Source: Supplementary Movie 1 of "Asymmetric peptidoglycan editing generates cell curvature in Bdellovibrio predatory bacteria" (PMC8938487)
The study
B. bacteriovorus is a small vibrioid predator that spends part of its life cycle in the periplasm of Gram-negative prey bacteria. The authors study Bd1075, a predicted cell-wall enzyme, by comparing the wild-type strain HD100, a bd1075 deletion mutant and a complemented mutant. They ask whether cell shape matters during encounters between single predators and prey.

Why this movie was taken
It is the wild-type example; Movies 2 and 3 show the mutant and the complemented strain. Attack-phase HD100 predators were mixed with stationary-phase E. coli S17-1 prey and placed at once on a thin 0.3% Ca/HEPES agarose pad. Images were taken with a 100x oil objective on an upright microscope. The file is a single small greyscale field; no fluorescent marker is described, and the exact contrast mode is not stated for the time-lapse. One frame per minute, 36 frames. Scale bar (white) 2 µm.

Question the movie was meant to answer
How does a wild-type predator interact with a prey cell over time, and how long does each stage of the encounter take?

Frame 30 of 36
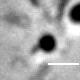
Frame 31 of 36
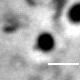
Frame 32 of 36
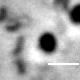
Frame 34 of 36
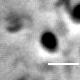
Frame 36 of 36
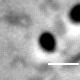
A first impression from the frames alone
Prey becomes oval again, along its original long axis and across the line of entry. Seen: as the predator's projection disappears, the near-round prey (about 1.05) becomes an oval of about 1.3. Its new long axis in frames 33-36 has nearly the same tilt as the rod in frames 1-8, and runs roughly across the direction from which the predator entered through the flank. Inference: a predator simply pushing straight in would stretch the prey along the entry line. The observed axis suggests that the predator turns to lie along the old rod axis, that the wall keeps an anisotropic memory of the rod, or that a rod tipped up by the attached predator falls back once the load is gone. The same oval turn was noted in the complemented strain's movie.

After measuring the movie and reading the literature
Rounded prey turns oval as predator slips inside
In two of three filmed attacks, a bacterial prey cell that had become nearly round while a Bdellovibrio clung to its side turned measurably oval again within a few minutes, as the predator went in; why is not settled.

The predator is never visible inside the prey in these movies, so the cause of what follows is untested, and the one case that might have separated the explanations gave a null result.

Bdellovibrio softens its prey's wall, and the rod rounds into a bdelloplast around the time of entry (PMC3276566). In the main movie the prey rounds steadily while the predator clings to its flank, to a ratio of 1.01-1.03 in frames 29-30. As the outside part of the predator disappears, the prey becomes oval again, 1.30-1.33 in frames 34-36. Focus does change the apparent shape, so I compared only sharp frames: the decline scatters by 0.014 and the rebound is 0.29. In the complemented strain's movie, also a flank entry, the rebound is 0.13 with scatter 0.017. In the mutant's movie, a polar entry into prey that never became round, there is none. The rebound is therefore seen in 2 of 3 cells.

The first reader's axis description is right but ambiguous. In the main movie the final axis is 0.2° from the old rod and 4° from the perpendicular to entry, which are almost the same line. In Movie 3 it is 14° from the rod and 16° from the perpendicular. In Movie 2 it follows the rod, which is also the entry line. So simple stretching along the entry line is not what happened in the two flank entries, but memory of the rod fits the angles slightly better than a rule based on entry.

I still slightly favour the predator lying along the wall inside (40%), because the rebound coincides with entry, and in Movie 3 the outline grows where the grey rim broadens beside the entry point. Labelled predators do lie against the wall at 1 h. Leftover wall anisotropy is close behind (30%), and the two could act together. A tipped rod falling back is unlikely in the main movie, since the short axis shrinks from 15.8 to 14.6 px, but remains possible in Movie 3.

The paper shows the ovals in Supplementary Fig. 11 without comment, and its scheme ends in a circle. It reports stretching only by the straighter mutant, much later. Slightly oval bdelloplasts are known (PMC4876506), and invaded bdelloplasts are about as circular as empty ones (PMC11003981), which hints that the oval may be short-lived or small. What is left as new is the rebound itself, at entry, in two cells. Comparing rod, entry and final angles over the authors' 90 recorded invasions per strain, with a labelled predator, would decide it.

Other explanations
(1) Leftover anisotropy or elastic memory of the rod wall, about 30%. For: final axis is 0.2° (main), 1.5° (Movie 2) and 13.7° (Movie 3) from the rod, closer than the perpendicular-to-entry rule in 3 of 3; in Movie 3 it is 7° from the last pre-entry axis. Against: does not by itself explain why the rebound coincides with entry; Movie 2 shows no lengthening along the rod (major -0.02 px against trend), though it never rounded, so this is a weak test. Memory plus internal predator may act together.
(2) Release of load or of the predator's pull along the entry line, about 13%. For: same timing. Against: along-entry width barely changes (13.7 to 13.2; 14.5 to 14.9 px).
(3) Rod tipped up by the predator and falling back, about 10%. Against in the main movie: tipping one unchanged axisymmetric cell cannot raise its short projected axis, yet this goes 15.8 (round) to 14.6 px (oval). Not excluded in Movie 3 (16.4 to 16.0 px). No 3D data.
(4) Focus or segmentation, about 4%: focus changes the ratio, but the rebound remains in sharpness-matched frames.
(5) Isotropic swelling, about 3%: area rises 6% in the two flank entries and cannot make an oval alone.

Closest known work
Nearest: PMC3276566 (opened). Same: time-lapse of WT entering E. coli; rounding starts on average 2.3 min before invasion and finishes with it (N = 50). Differs: one-way rounding, no return to oval, no axis; here sharp-frame rounding proceeds through the whole attachment. Left as new: the rebound at entry in 2 of 3 cells and its axis. 
PMC4876506 (opened): ovoid mutant prey ghosts 1.64 by 1.48 µm, said to resemble bdelloplasts in size; static, so slightly oval bdelloplasts are already known. 
PMC11003981 (opened): empty bdelloplasts are smaller (0.917 vs 1.286 µm²) but as circular as invaded ones (0.989 vs 0.986), which speaks against a large lasting predator-made oval. 
PMC10127604 (opened): WT makes 97.4% spheres by circularity >0.96; a mutant leaves rods. 
PMC8938487 (source): stretching by the mutant during growth. 
PMC10225642 (opened): review, nothing in the passages read. Only open PMC papers were searched.

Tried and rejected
My first reading that Movie 2 also widens across entry, making a rule for all three movies, is withdrawn: against its own slow trend the change is 1.3 sd. Gaussian blur as a focus control is weak, since it did not reproduce real focus jumps; replaced by sharpness-matched frames. Raw threshold moments were biased by the attached predator. High gain could not show the internal predator. The neighbouring prey is cut by the frame edge, so there is no uninvaded control. Searches found no report of the rebound.

